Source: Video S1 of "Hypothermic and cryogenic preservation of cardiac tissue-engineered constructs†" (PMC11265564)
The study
The authors build constructs from human iPSC-derived cardiomyocytes (90%) and human fetal cardiac fibroblasts (10%) in a gelatin-methacryloyl/collagen hydrogel, supported by a melt-electrowritten polycaprolactone scaffold of hexagons (side 400 µm). They test cold storage and freezing for three days, then rewarm and culture the constructs.

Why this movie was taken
It belongs to the beating-rate recordings and shows the time-matched control, kept in normal culture without preservation (D7+4: 7 days of culture plus 4). Cardiomyocyte age at seeding is not stated for this video. Bright field, no fluorescent marker, single panel; the dark hexagonal framework is the scaffold. Filmed at 37 °C with a GoPro on the microscope; methods state twenty-second videos. No scale bar or clock.

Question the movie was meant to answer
Does the construct contract, and if so at what rate, and how is any movement distributed across the field?

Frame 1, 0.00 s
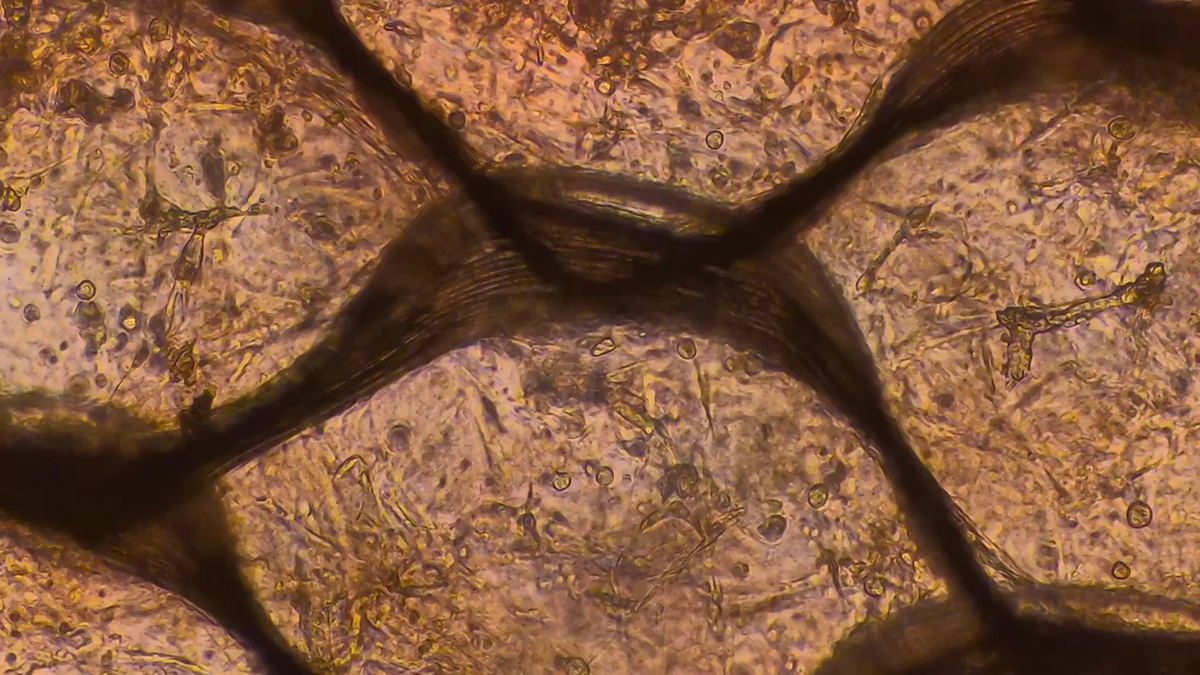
This construct is a small piece of engineered heart muscle: human iPSC-derived cardiomyocytes, seeded nine to one with cardiac fibroblasts, live in a soft gelatin/collagen gel that a polycaprolactone lattice holds in shape. In cardiomyocytes generally, an action potential opens L-type calcium channels, the sarcoplasmic reticulum releases more calcium, and myosin pulls on actin until calcium is pumped away again. iPSC-derived cells usually fire without a stimulus, and gap junctions can pass the impulse from cell to cell, so a well-joined tissue shortens together. Fibroblasts remodel the matrix and help carry the force to the gel and lattice.

After 11 days in normal culture, cells and matrix fill every visible pore up to the scaffold walls. Many cells look elongated and run in mixed directions, so their forces probably point several ways, while scattered round bodies may be cells that never spread or have died. Without a label, cardiomyocytes and fibroblasts cannot be told apart. The branched strand in the right-hand pore could be a cell-covered fibre or a bundled cord, and will make a useful landmark. One still cannot show whether the tissue is contracted or relaxed; the coming frames test whether it beats, how fast, and whether neighbouring pores move together.

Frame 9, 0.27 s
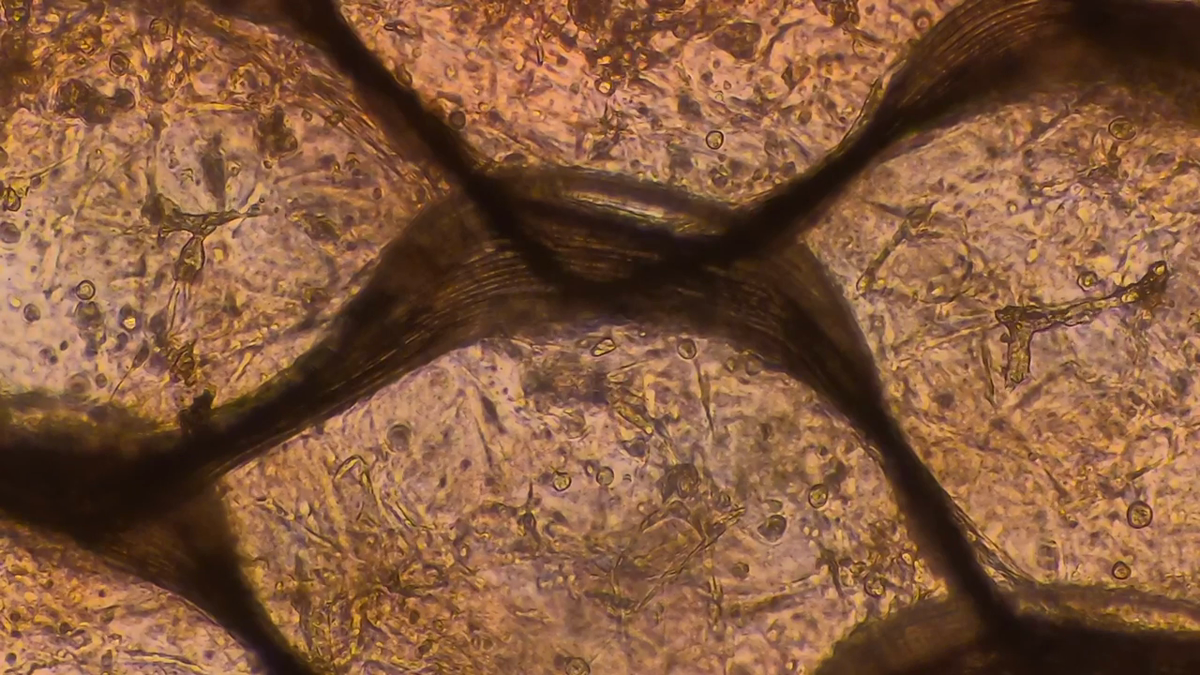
The left pore starts a contraction while the right pore is coming out of one, so the two sides are at different points of the beat. For about the first tenth of a second the left strand is still; then, centred on 0.16 s, its left end is drawn inward while the fork and the elongated body hanging from it shift down and sharpen. In the right pore the movement runs the other way: both arms of the strand lengthen, the short arm's tip moves away from the junction, and the round cell above slides outward, as expected when gel recoils after a pull. The opening image therefore probably caught the right side already shortened. Scaffold walls and the central pore's cells hold their places, so stage drift or refocusing of the whole field is unlikely.

A shift completed in little more than a tenth of a second fits calcium-triggered shortening, and is too fast for cell crawling or matrix remodelling. The strands may contain cardiomyocytes or be pulled by neighbours. One side pulling as the other lets go argues against a simultaneous beat; a repeat is needed to establish a rhythm.

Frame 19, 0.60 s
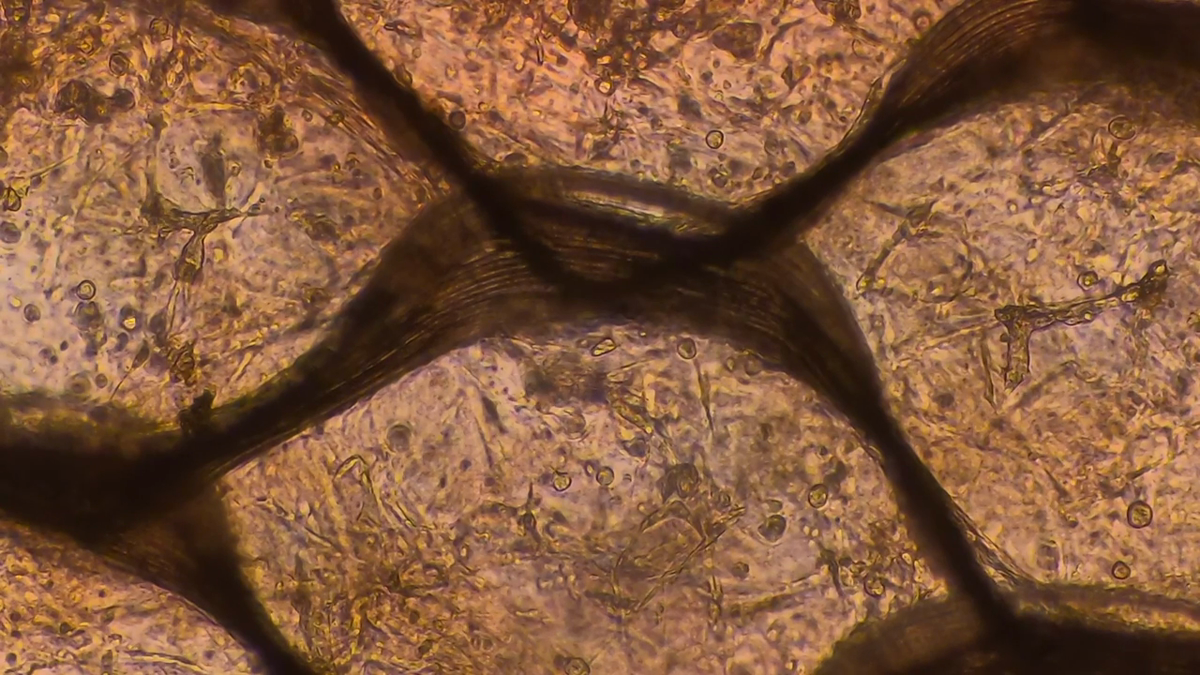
The left pore holds its pull and then begins to relax, while a third group of cells contracts in the pore above the central scaffold node. The left fork and the body hanging from it keep their displaced, sharp outlines until about 0.45 s, then start back toward their earlier shape by 0.60 s. The right-hand strand finishes lengthening by about 0.4 s and then lies still. Near the far edge of the upper pore, a dark cell clump jerks away from the node, centred on 0.36 s, and stays displaced at 0.60 s. The scaffold walls and the central pore's cells keep their places.

The left return takes about 0.3 s, against about 0.12 s for the onset. In cardiomyocytes generally, SERCA and the sodium–calcium exchanger clear calcium, cross-bridges detach and stretched matrix recoils; that slower sequence would fit but is not visible. The reversal strengthens the case for a contraction–relaxation cycle over one-way drift. Each of the three places moves at its own moment, so this field has not been activated as one.

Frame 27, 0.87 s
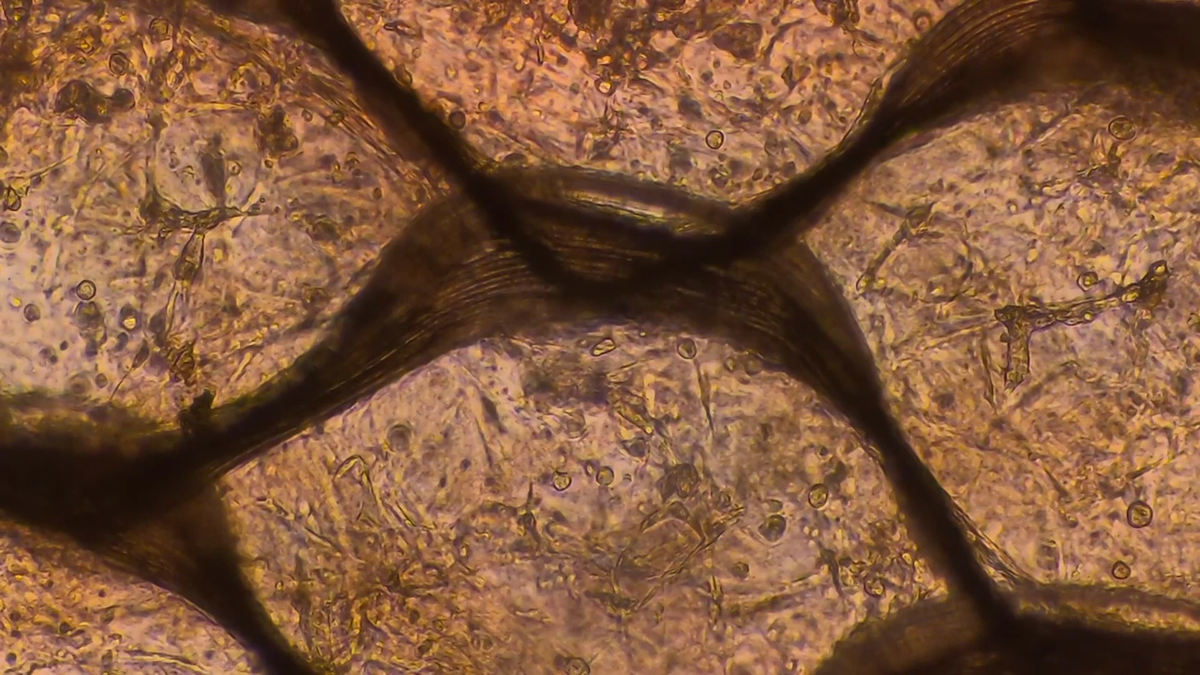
The tissue completes its relaxation and then rests in all the places seen to move. In the left pore the fork and its hanging body pass half-way back at about 0.63 s and reach their starting outline by about 0.8 s; the clump in the upper pore springs back at about 0.7 s. The right-hand strand, already relaxed, keeps its outline, and the spindle-shaped cell and round bodies beneath the central scaffold strut keep their shapes and spacing. The return to the same posture shows that the pull was elastic, with no slip of cells or matrix.

In iPSC-derived cardiomyocytes generally, a pause like this is when calcium is low and the membrane drifts back toward threshold, partly through pacemaker current; neither can be seen here. The left pore contracted at about 0.16 s and has no successor by 0.87 s, which puts its rate below about 85 beats per minute.

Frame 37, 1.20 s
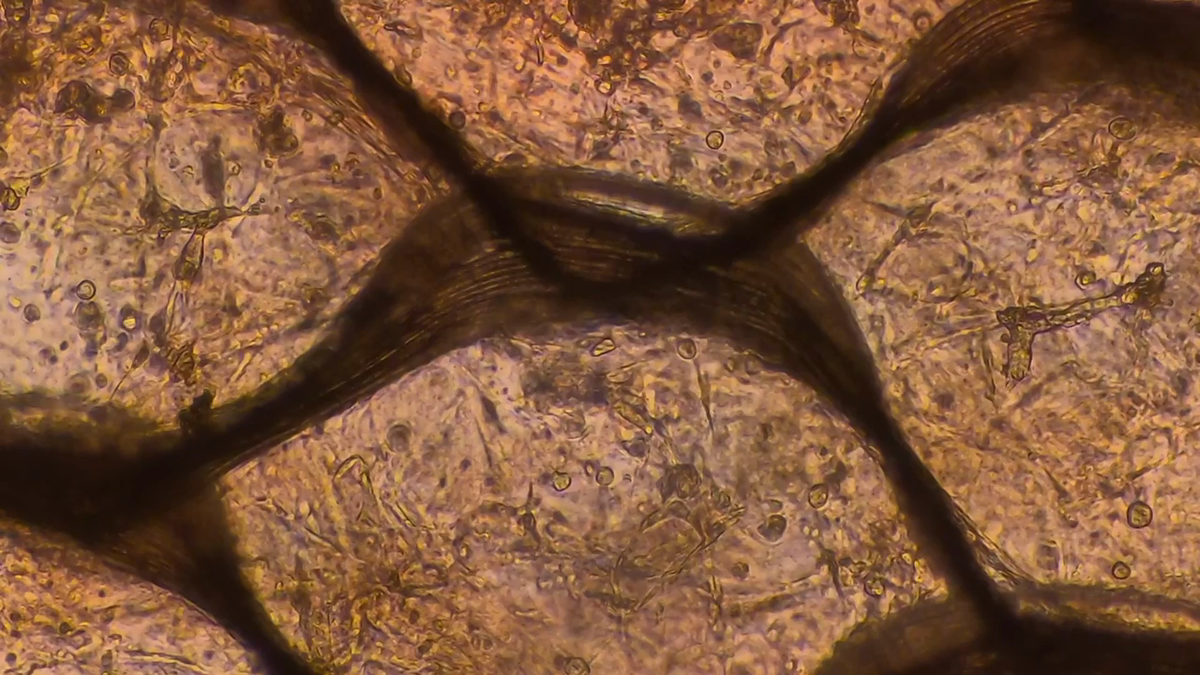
The right pore contracts. Its branched strand lies at rest through about 0.93 s, then shortens within about 0.15 s, centred on 1.05 s: the tip of the long arm and the junction draw together, taking about 2% off the arm, the short arm pulls up toward the junction by about 3%, and its edges broaden. The round cell above the long arm and the thin process beside the short arm are drawn along, so neighbouring gel is pulled inward too. Shortening along both arms is hard to explain by a tilt or focus change alone, and its speed fits calcium-triggered contraction of cardiomyocytes in or around the strand.

The left fork and the upper clump stay at rest meanwhile, and the central pore's cells and scaffold hardly move. This beat therefore belongs to the right side alone; its delay after the left-hand beat at 0.16 s must not be read as a beat interval. The right strand rested for about 0.8 s between its earlier relaxation and this onset. The left side has now gone more than 1.0 s without a second contraction, so its rate is below about 58 beats per minute. The strand is still shortened at 1.20 s.

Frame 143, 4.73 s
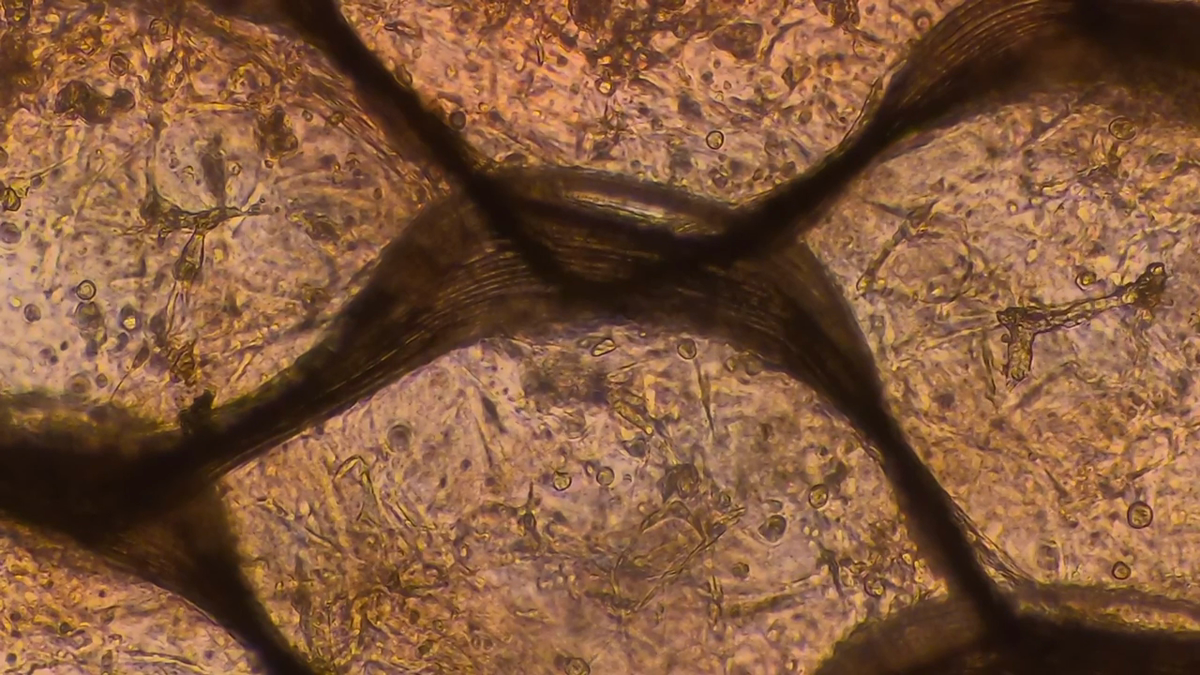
The construct beats steadily, with each of three sites contracting on its own schedule. The left pore pulls at about 1.40, 2.61 and 3.89 s, the right-hand strand shortens at about 2.19, 3.44 and 4.61 s, and the clump in the upper pore jerks at about 1.52, 2.68 and 3.87 s. Every excursion returns to the same rest posture, so the cells deform the gel elastically, without slippage or visible remodelling. At 4.73 s the right strand is shortened and the left fork is at rest.

The left onsets, counted from 0.16 s, are about 1.24 s apart, or 48 beats per minute; the right and upper sites run slightly faster, near 51. The sites are not in step. The left follows the right by about 0.36 s at first and by about 0.45 s at 3.89 s, while the upper clump, which began 0.2 s after the left, has caught up with it. A fixed conduction delay would stay constant, so this slow slip suggests separate pacemaking groups that are weakly joined or not joined. Cells in the central pore and the lattice show no comparable movement.

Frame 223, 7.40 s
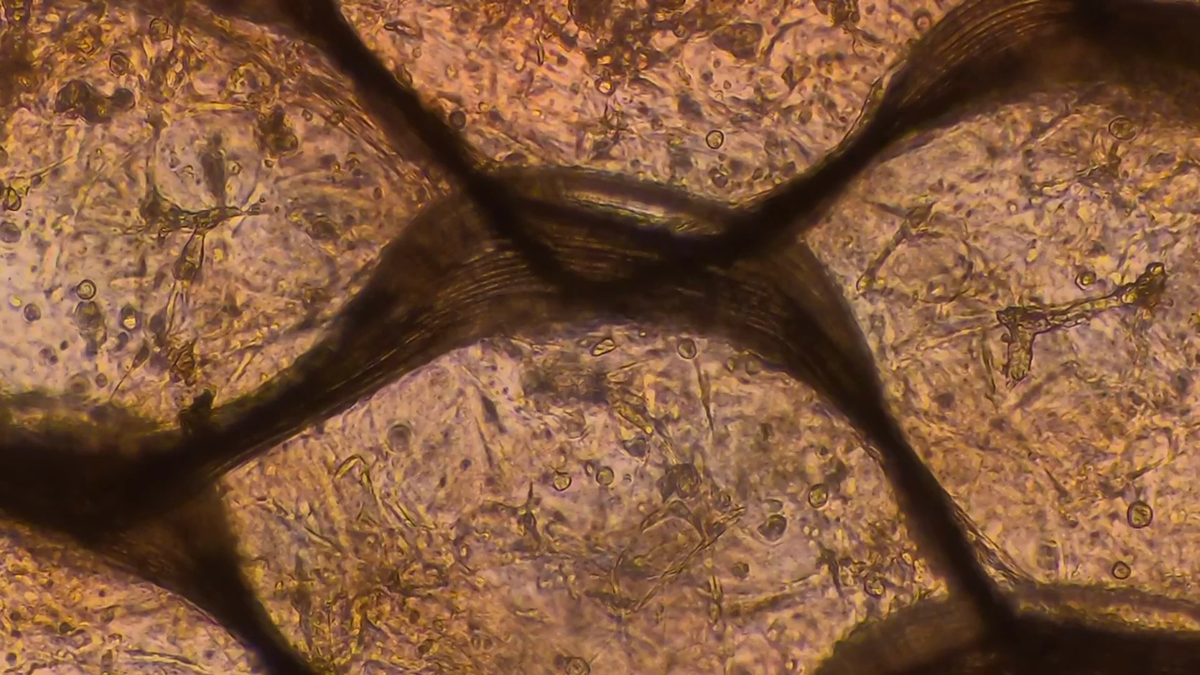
All three sites keep beating, and the order in which they fire is shifting. The left pore contracts at about 5.12 and 6.38 s, the right-hand strand at about 5.85 and 7.08 s, and the upper clump at about 5.04 and 6.23 s. The right strand is still shortened at 7.40 s, while the left fork is relaxed. In each right-hand beat the strand's arms draw toward their junction and the round cell above is pulled along; the spindle-shaped cell near the scaffold wall moves only slightly, so strain falls off toward the wall.

The left now follows the right by just over 0.5 s, and the upper clump fires about 0.1–0.15 s ahead of the left, having begun the movie behind it. Overtaking of this kind needs at least two pacemakers with different periods; one impulse spreading slowly through the field would not produce it. Small displacement does not mean weak cells, because tension built against stiff matrix gives little shortening, and bright field cannot measure that tension. The central pore again shows no clear beat.

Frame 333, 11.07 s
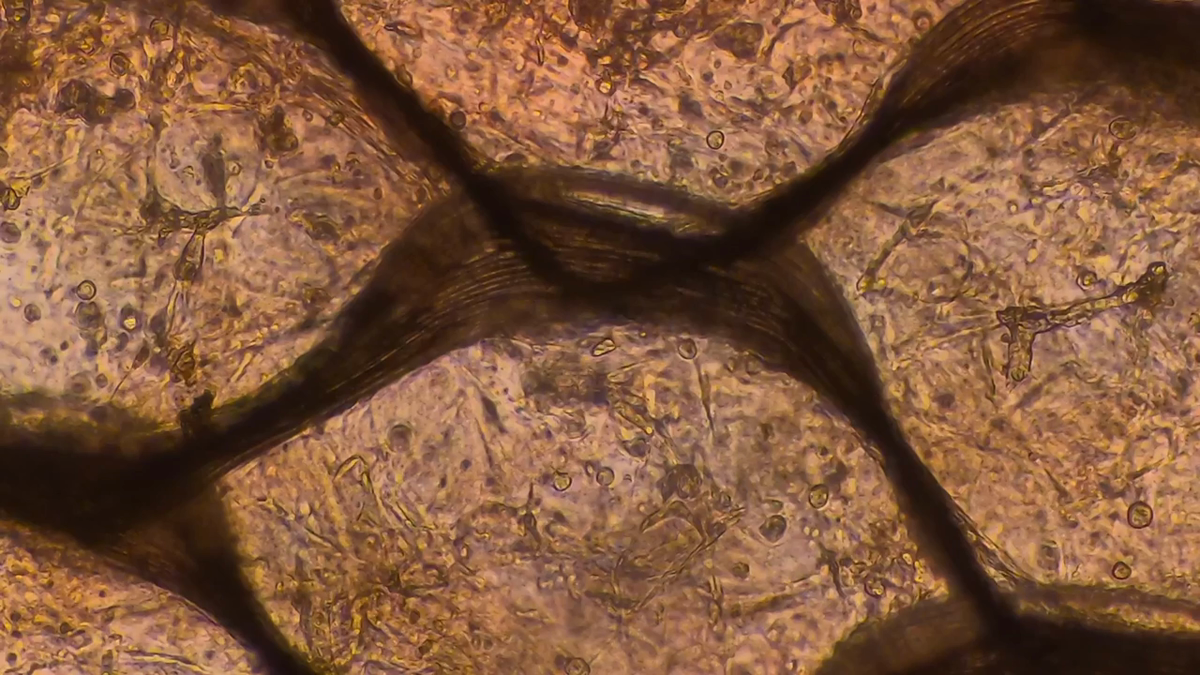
The construct goes on beating without fatigue or missed beats. The right strand relaxes at about 7.5 s and shortens again at about 8.32, 9.51 and 10.72 s; the left pore contracts at about 7.63, 8.85 and 10.09 s; the upper clump at about 7.44, 8.65, 9.80 and 10.99 s. At 11.07 s the right strand and the upper clump are displaced and the left fork is at rest.

With this many cycles the rates separate: about 48 beats per minute on the left, 49–50 on the right and 51 at the upper clump. The intervals at any one site vary by less than about 0.1 s, so each group is regular in itself. The delay from right to left has lengthened to nearly 0.6 s, and the clump now leads the left by almost 0.3 s. The sites therefore drift against one another over the movie, which fits independent pacemaking groups better than one wave with a fixed delay. Poor gap-junction contact across the gel or scaffold could isolate them, but junctions cannot be seen here. The central pore still shows no clear contraction of its own.

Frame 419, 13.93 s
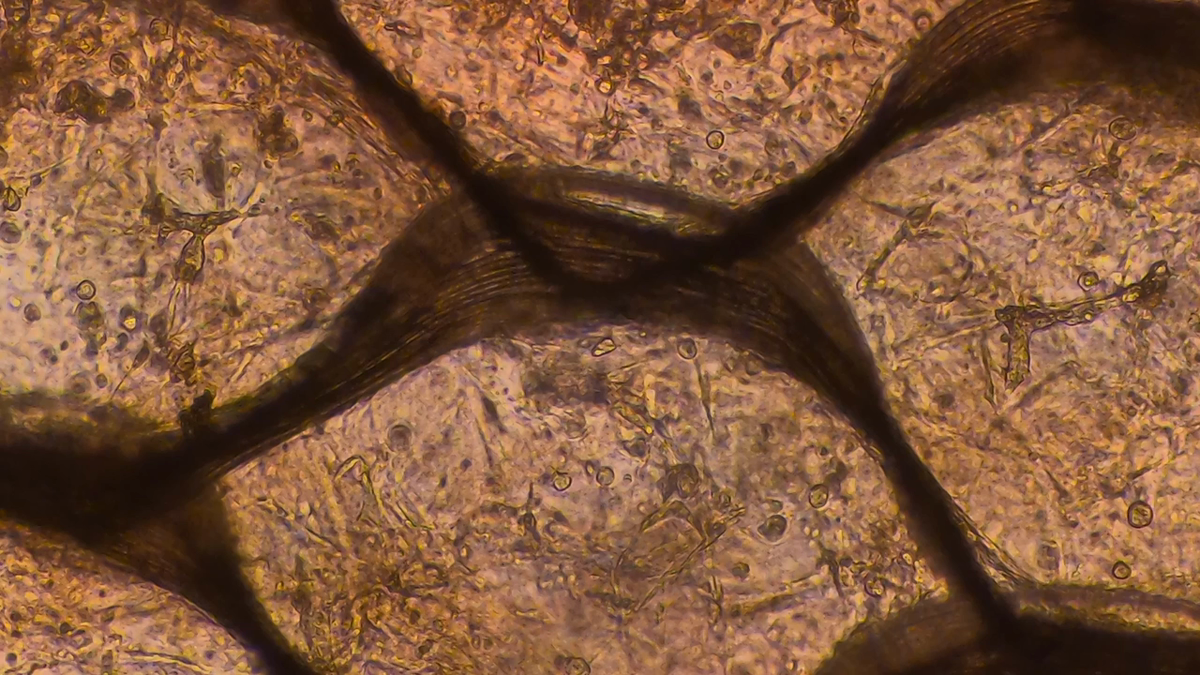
The right strand and the upper clump relax and the left pore begins one more contraction, before the recording stops showing live tissue. The right strand lengthens again at about 11.1 s. The left fork and its hanging body are pulled into their sharp, displaced form at about 11.35 s, about 0.6 s after the last right-hand onset, continuing the slow widening of that delay, and the clump springs back at about 11.4 s.

From about 11.7 s the image is held still: the left fork stays contracted past the moment, near 11.85 s, when its earlier beats would have released, and even the fine flicker of the camera disappears. Left contracted and right relaxed is simply the phase in which the picture froze. This pairing is no shared state of the two pores, and it is neither a sustained contracture nor a settling of the gel. From here to 13.93 s nothing can be said about whether the cells beat or rest.

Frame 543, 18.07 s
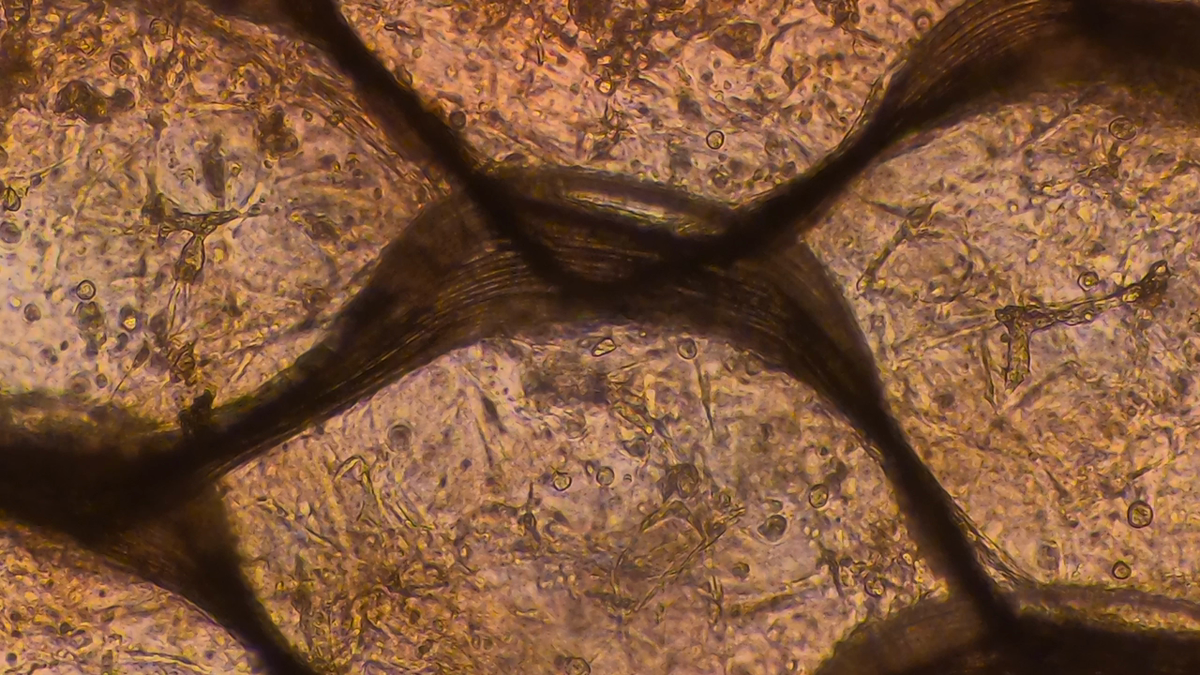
Nothing can be learned about the tissue's activity in this interval, because the same still image is held throughout. The left fork remains sharp and displaced, as at the peak of a beat, while the right strand remains at its full rest length with the thin process beside it distinct. A left-hand pull that had lasted about half a second in every complete beat would not be expected to persist for more than four seconds without the slightest wavering, in a picture that has also lost its normal flicker.

The stillness is therefore no evidence of quiescence, isometric tension, contracture or gel settling, and it must not be counted as missed beats when a rate is taken.

